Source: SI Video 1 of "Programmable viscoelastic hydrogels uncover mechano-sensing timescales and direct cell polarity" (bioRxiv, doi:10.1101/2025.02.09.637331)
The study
The authors embed Madin-Darby Canine Kidney (MDCK) epithelial cells in a synthetic gel, DyNAtrix, which carries RGD adhesion peptides. They vary its stiffness and how quickly it relaxes stress, and study the multicellular cysts that form. With a switchable crosslinker, an added DNA strand (the "fragilizer") changes the gel from slow to fast stress relaxation (about 11 h to 7 min) during culture.

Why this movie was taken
To follow live cysts after this switch. Cysts were first grown in slow-relaxing gel, with fragilizer added around day 4. Confocal, one panel, one frame about every 2 h for 3 days (37 frames); printed clock h:min:s, apparently from fragilizer addition. Scale bar 10 µm. The colours are not explained: most likely green is E-cadherin-mNeonGreen (cell-cell junctions) and magenta is podocalyxin-mScarlet (apical membrane). A second line (myosin-mNeonGreen, mucin-Halo) was also used in the study and cannot be excluded. Whether frames are projections or single planes is not stated.

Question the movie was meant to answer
Do cyst shape and the location of the apical marker change after the gel is switched, and if so, how and when?

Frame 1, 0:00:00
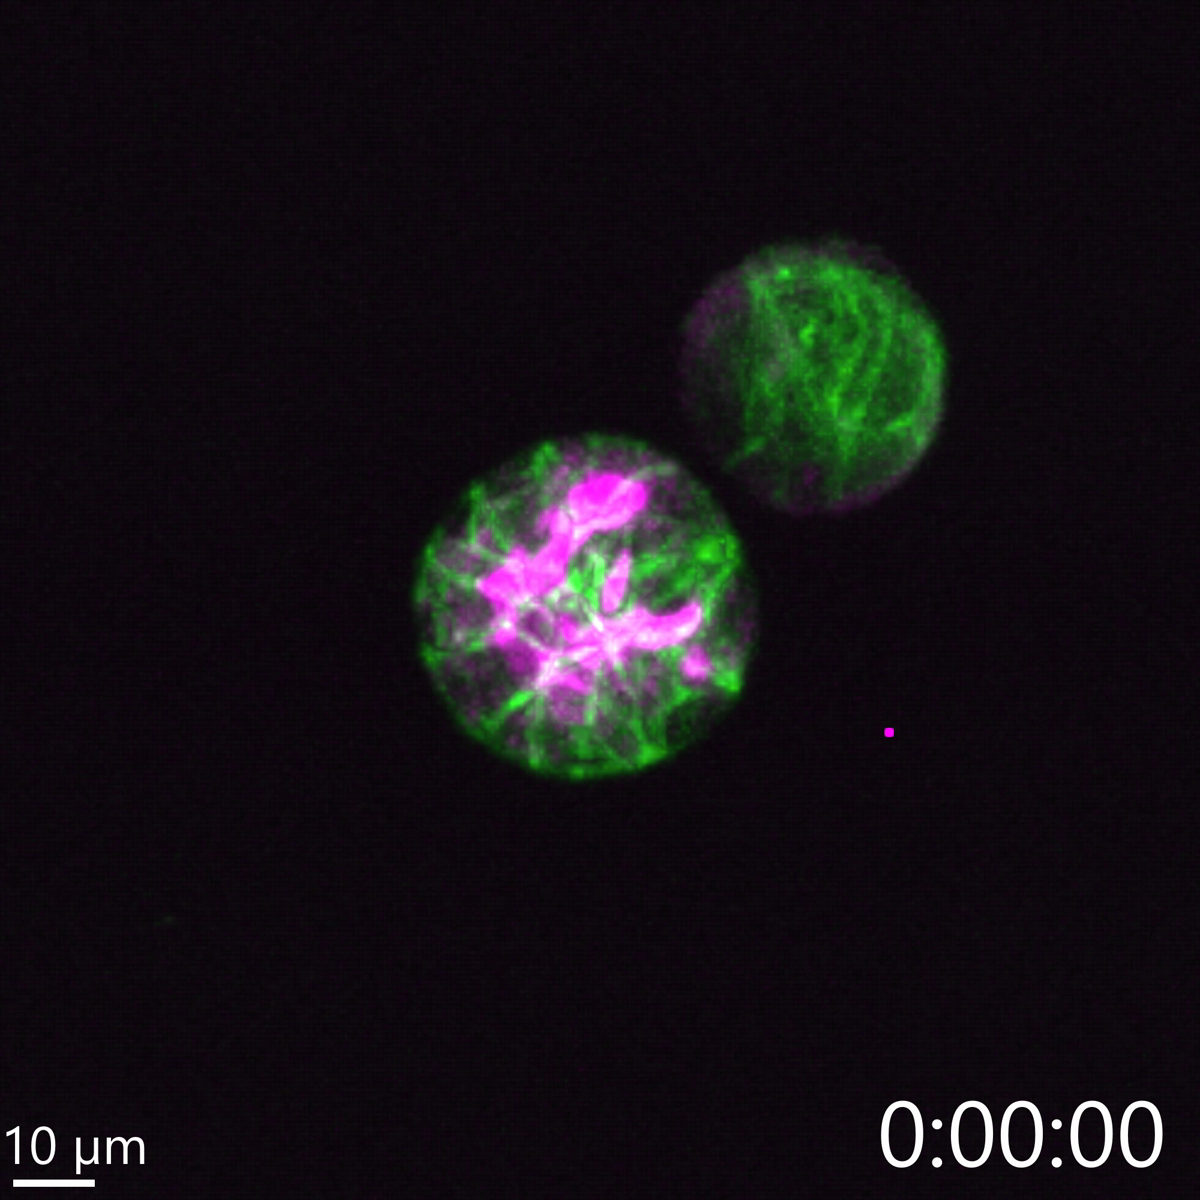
MDCK kidney cells build hollow cysts by polarising together. E-cadherin junctions hold neighbours side by side, while integrins grip the matrix (here the gel's RGD peptides) and, in other MDCK cultures, tell each cell which side is basal. Podocalyxin is then sent to the opposite, inner side, where its charged, sugar-rich surface helps open a lumen. The fragilizer leaves the cells' adhesive ligand in place but lets the gel yield within minutes rather than hours, so the experiment asks whether an established polarity depends on how long the matrix can sustain resistance to cell forces.

At the switch, the larger cyst, about 42 µm across, is apical-in: podocalyxin fills branched and separate pockets deep inside, while the gel-facing rim carries mainly the junction marker. The cells have therefore made several lumens, or one convoluted lumen, rather than a single round cavity, perhaps because the slow gel confines expansion. Its smooth, round outline fits a cohesive cyst under even confinement. The neighbour, about 33 µm across and separated from it by a few µm of gel, shows no bright internal lumen. It carries faint apical marker along parts of its edge and in a few dim internal spots, so it may be organised differently, express little reporter or be sampled at another depth. The authors describe the apical signal in this movie as podocalyxin, so the junction signal is most likely E-cadherin, although the neighbour's looks fibrous here.

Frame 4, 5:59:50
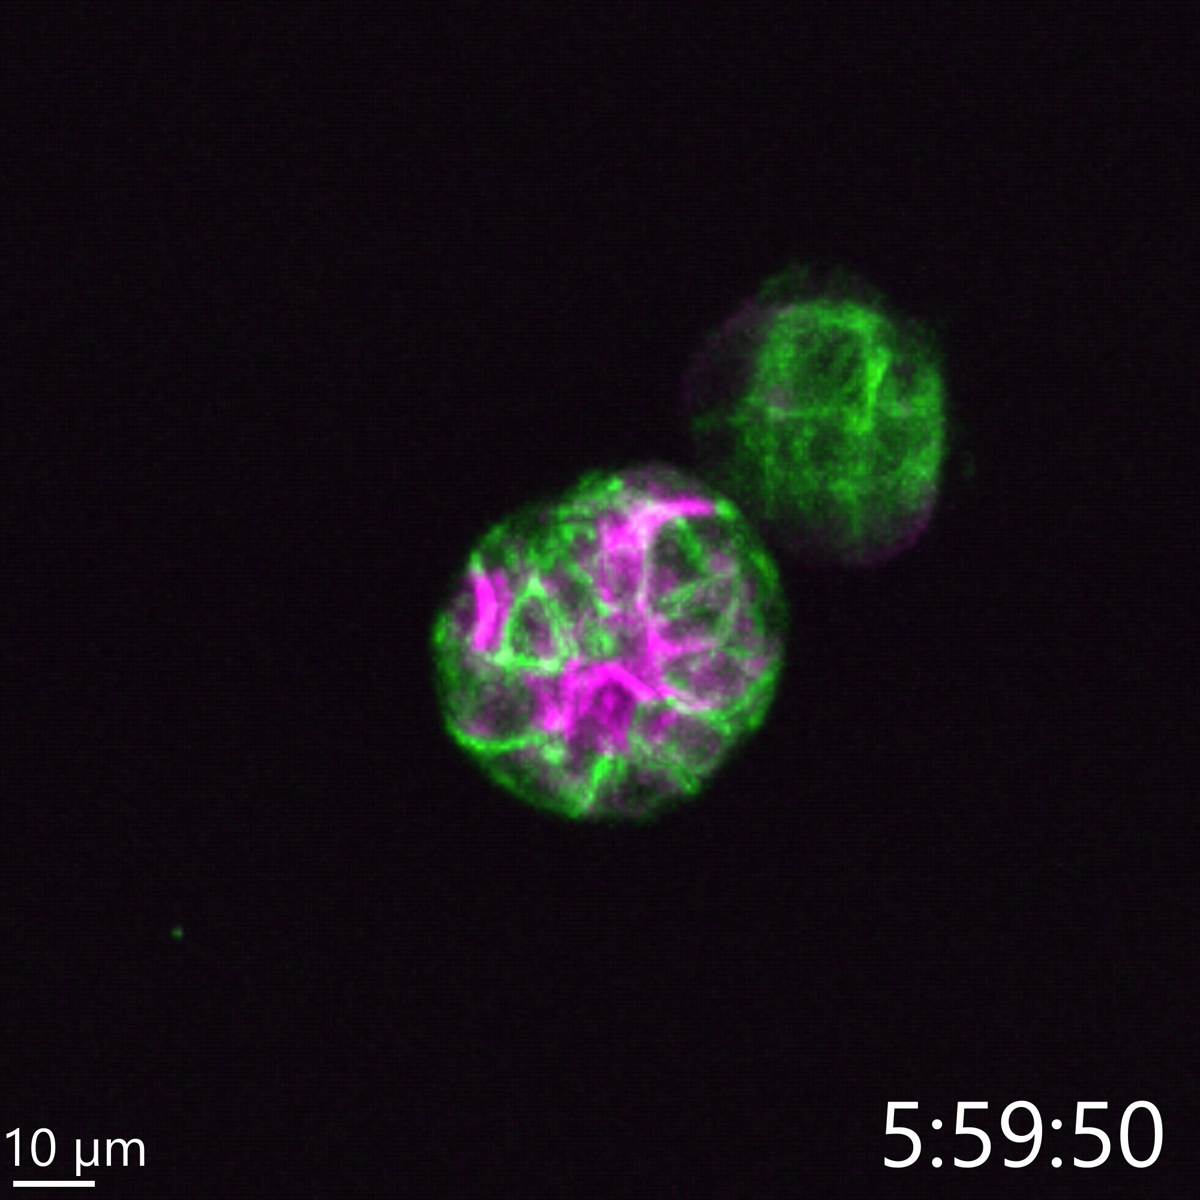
The larger cyst is remodelling its apical compartments while remaining mostly apical-in. Its broad podocalyxin-rich pockets thin steadily from the first interval, and by 6 h their bright area is about half what it was; what remains is mainly narrow bands between cells around a deep apical region. Two bands now lie just inside the rim, yet most of the gel-facing surface still lacks strong apical marker, so this is not clear inversion. Lumens may be narrowing and shifting as cells exchange positions; cyst rotation or a change in the sampled depth could also bring different lumens into view.

Shape responds only slightly: the larger cyst stays nearly round until 4 h and is a little lobed by 6 h, while the neighbour lengthens gradually and has a fuzzy fringe that may be protrusions entering the gel. Since the gel should now relax within minutes, cell contractility and adhesion can probably reshape it. The gap of about 4 µm between the two cysts has almost closed by 6 h, so they may be pulling or sliding together through the yielding gel. The larger cyst's width barely changes, so the cells are rearranging more than the cyst is expanding.

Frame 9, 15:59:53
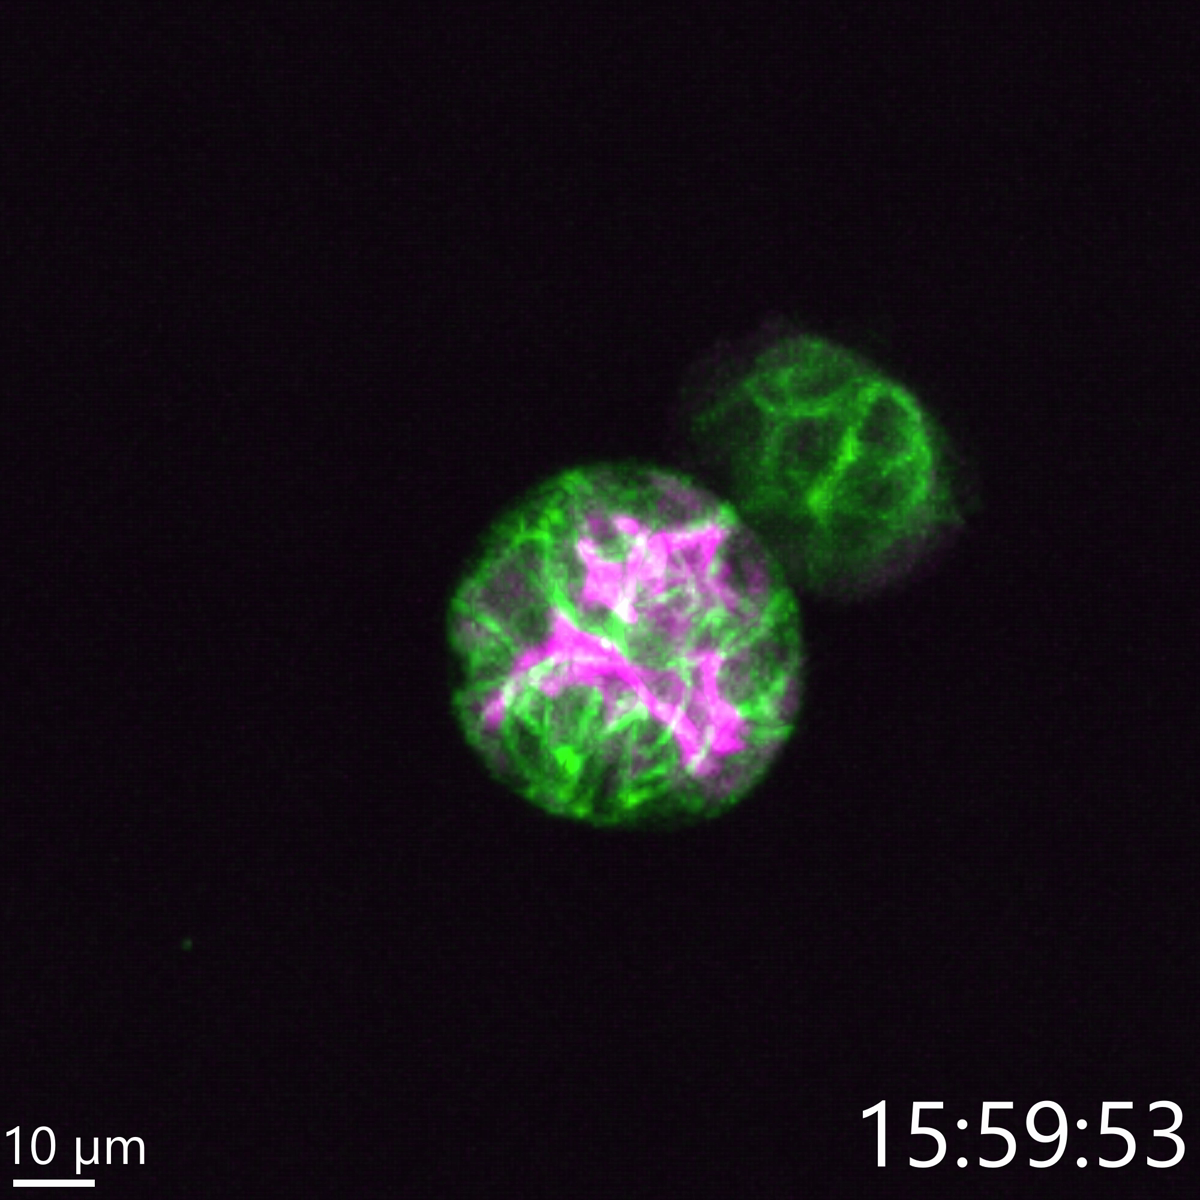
The larger cyst is reorganising while keeping its apical surface inside. By 10 h, podocalyxin has gathered from scattered bands into a broader central region. By 12-14 h it forms a band with a separate patch beside it, and tall cells line up between the band and the gel, their lateral junctions running outward like a columnar epithelium. Lumens may be fusing as the cells align, but by 16 h the apical regions are branched again, so a single stable lumen has not formed; rotation or a depth shift could add to these changes.

The gel-facing rim still lacks strong podocalyxin, so ten hours more in presumably fast-relaxing gel have not inverted polarity. The slight lobing at 6 h was transient: the cyst is round again and only slightly wider, which weakens my suggestion of gradual reshaping. The two cysts, however, come into contact: their centres draw about 5 µm closer, to 34 µm, and their outlines now abut or overlap, probably because the softened gel between them gives way.

The neighbour now shows clear cell outlines, some converging on a common point at 12-14 h, which favours E-cadherin over myosin. It still has no bright apical lumen, and faint apical marker persists at its outer edge, possibly an apical-out arrangement.

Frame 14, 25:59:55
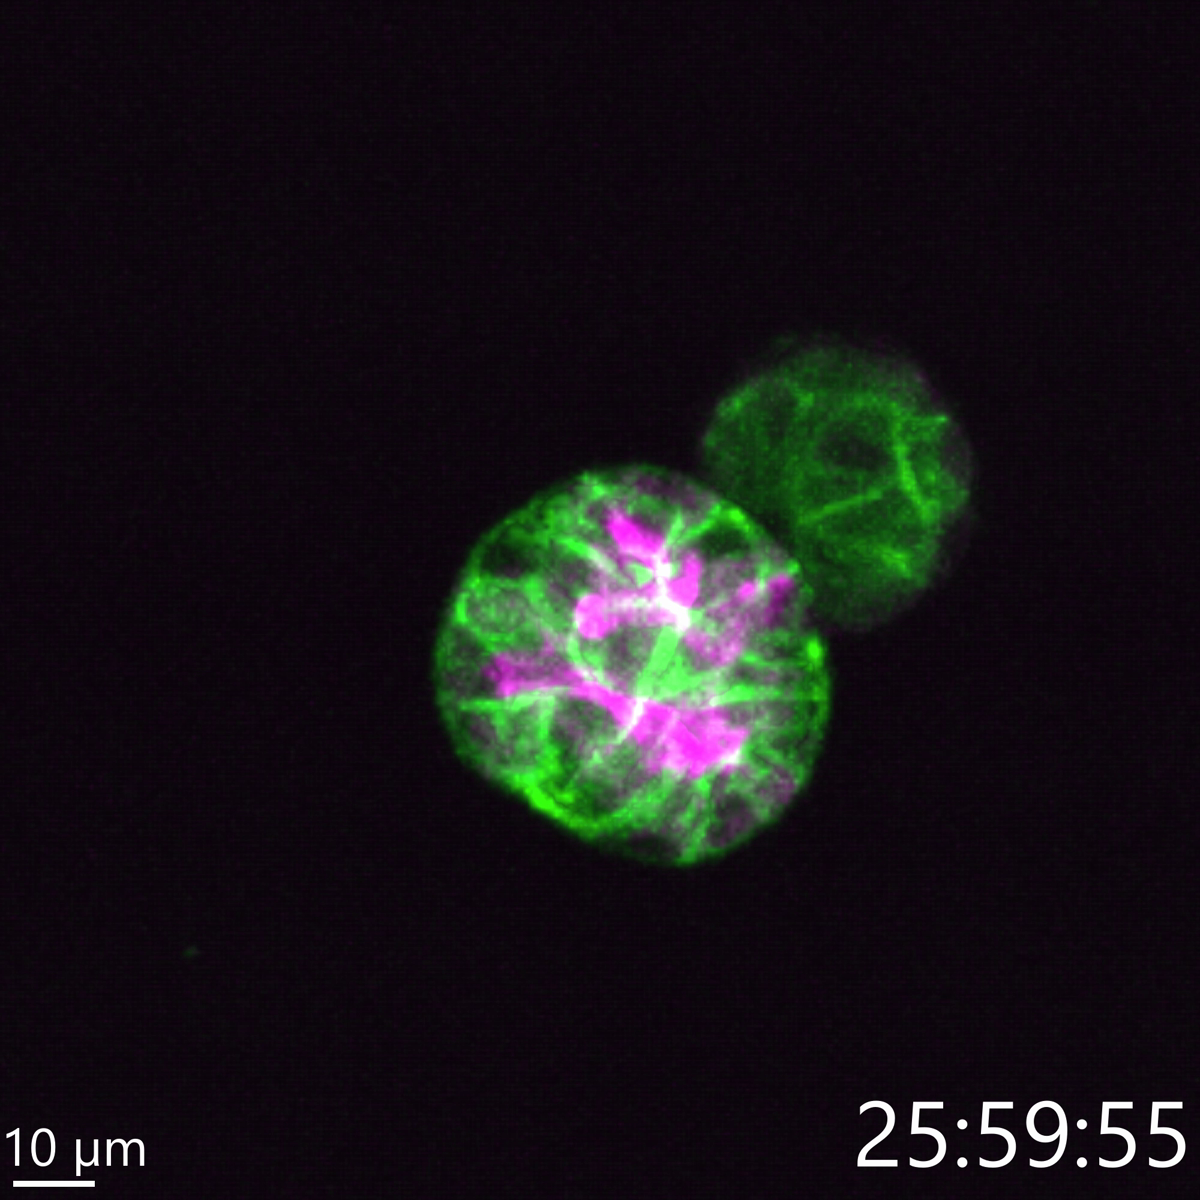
The larger cyst is now growing while keeping its apical-in polarity. Its diameter rises fairly steadily from about 44 to 48-49 µm, roughly a third more volume if it is spherical. The apical regions do not swell into a round cavity to match, so added cell mass is more likely than lumen inflation, though no division is resolved and a depth shift could contribute. The faster-relaxing gel probably makes room as the cells push outward.

Two main podocalyxin-rich regions persist on either side of a central group of cells, a multi-lumen or folded arrangement. By 22 h, tall cells again line up between one band and the gel; at 22-26 h a junction runs through the group separating the bands. That intervening tissue may be hindering lumen fusion.

By 26 h the junction marker outlines much of the rim, and a small podocalyxin patch lies close to the edge beside the neighbour. This is too local to indicate inversion. The neighbour barely grows and still lacks a bright apical lumen; its cell outlines mainly rearrange.

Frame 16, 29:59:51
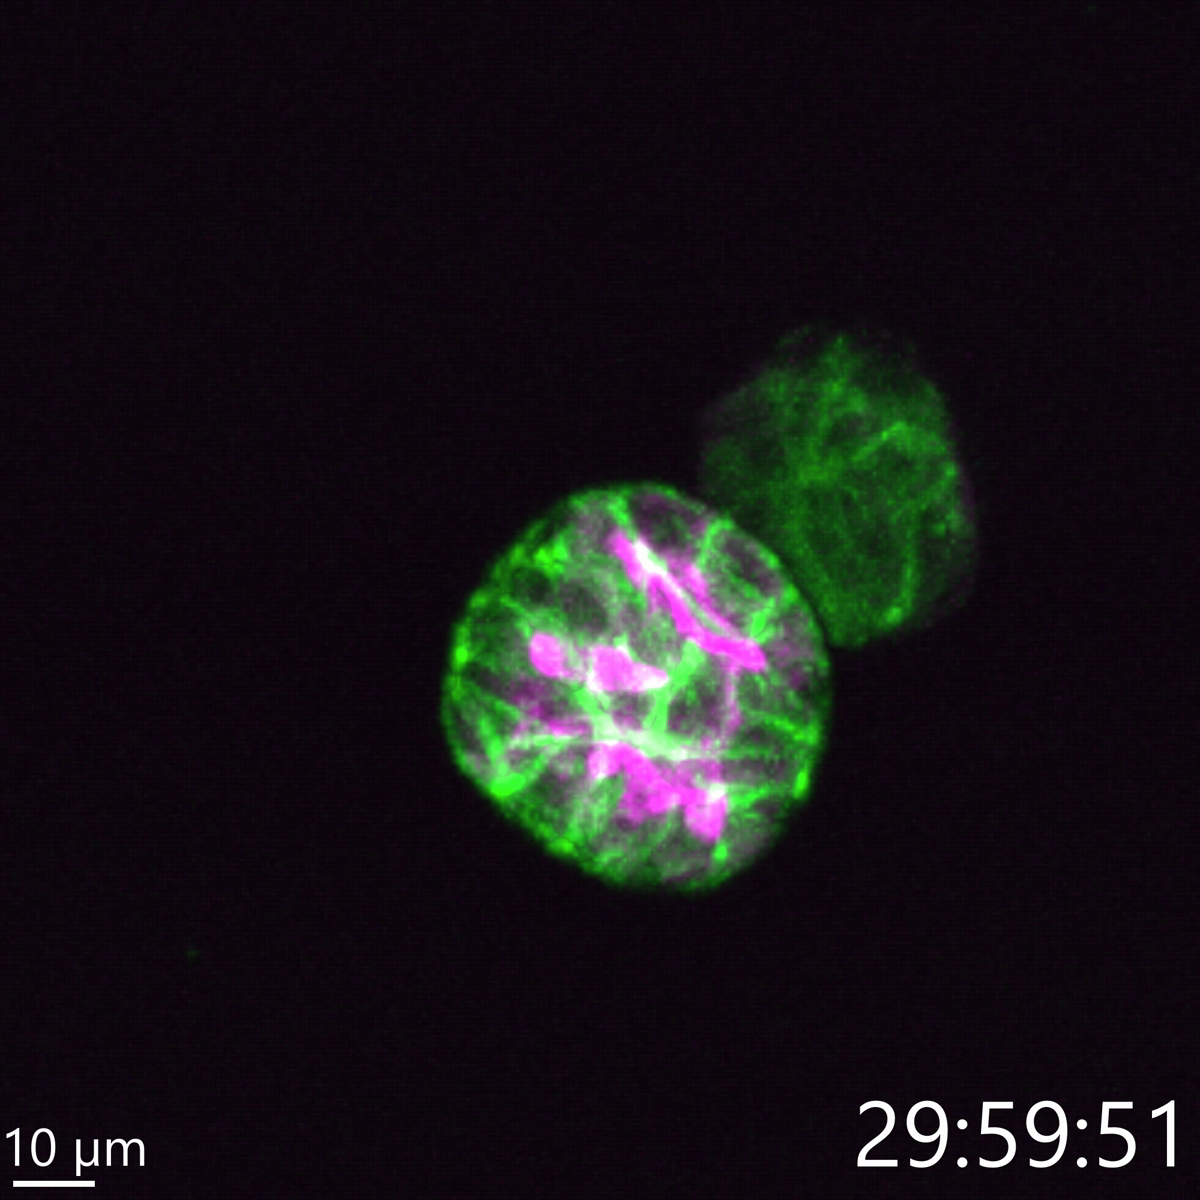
The larger cyst is rearranging its internal apical surfaces, with polarity still apical-in. Beside the neighbour, the branched podocalyxin region persists to 28 h, then by 30 h becomes two straight, closely spaced bands, the longer one about 20-25 µm long and the two only 3-4 µm apart, with cells lined up between them and the rim. The junction marker peaks in the narrow strip between the bands, where podocalyxin dips. They are therefore more likely neighbouring apical clefts with cells in contact between them than the two walls of one open slit. Rotation or a depth shift could also expose a different lumen.

The podocalyxin that approached the rim at 26-28 h is no longer there, which further weakens inversion. Other apical pockets remain separated by central junctions, so lumens have not merged. Growth has largely paused, with diameter about 48 µm.

The neighbour changes little until 28 h, then becomes longer and more angular as its cell outlines shift, perhaps through contractility or rotation. It retains only faint apical marker at its outer edge.

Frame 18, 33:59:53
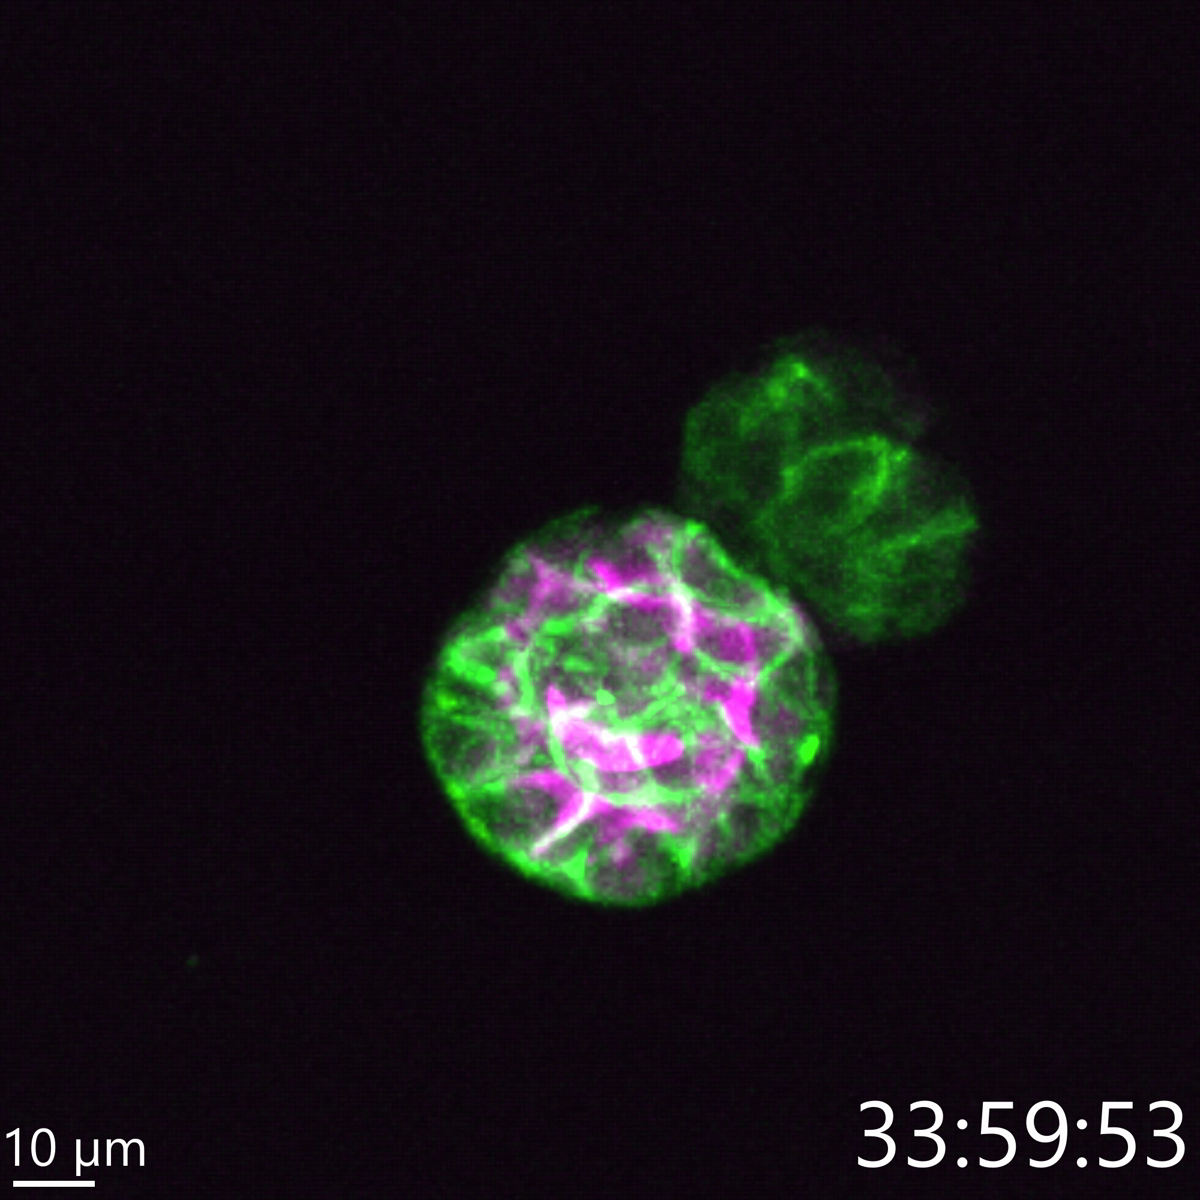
The larger cyst is reorganising its apical surfaces around a central group of cells, with polarity still apical-in. By 32 h the paired podocalyxin bands lie slightly farther apart, with a junction-lined, cell-like profile between them, which supports neighbouring apical regions separated by cells rather than one slit-like lumen. By 34 h podocalyxin forms a broken ring of patches between this central group and the outer cells, plus a broad pocket within it. Cells occupying the interior probably split the lumen into clefts, though rotation or a depth shift could produce part of this pattern.

The gel-facing rim remains mainly junction-marked, with faint apical signal reaching it locally beside the neighbour. Diameter stays near 48-49 µm, so the growth pause continues.

The neighbour changes shape more: it lengthens and narrows at a waist by 32 h, then shows a notch between two lobes at 34 h. Sharper cell outlines suggest its cells are bulging or rearranging, perhaps because the relaxing gel no longer holds it round. It still shows no bright lumen, and its weak edge podocalyxin, already fainter at 30 h than in the first hours, fades further.

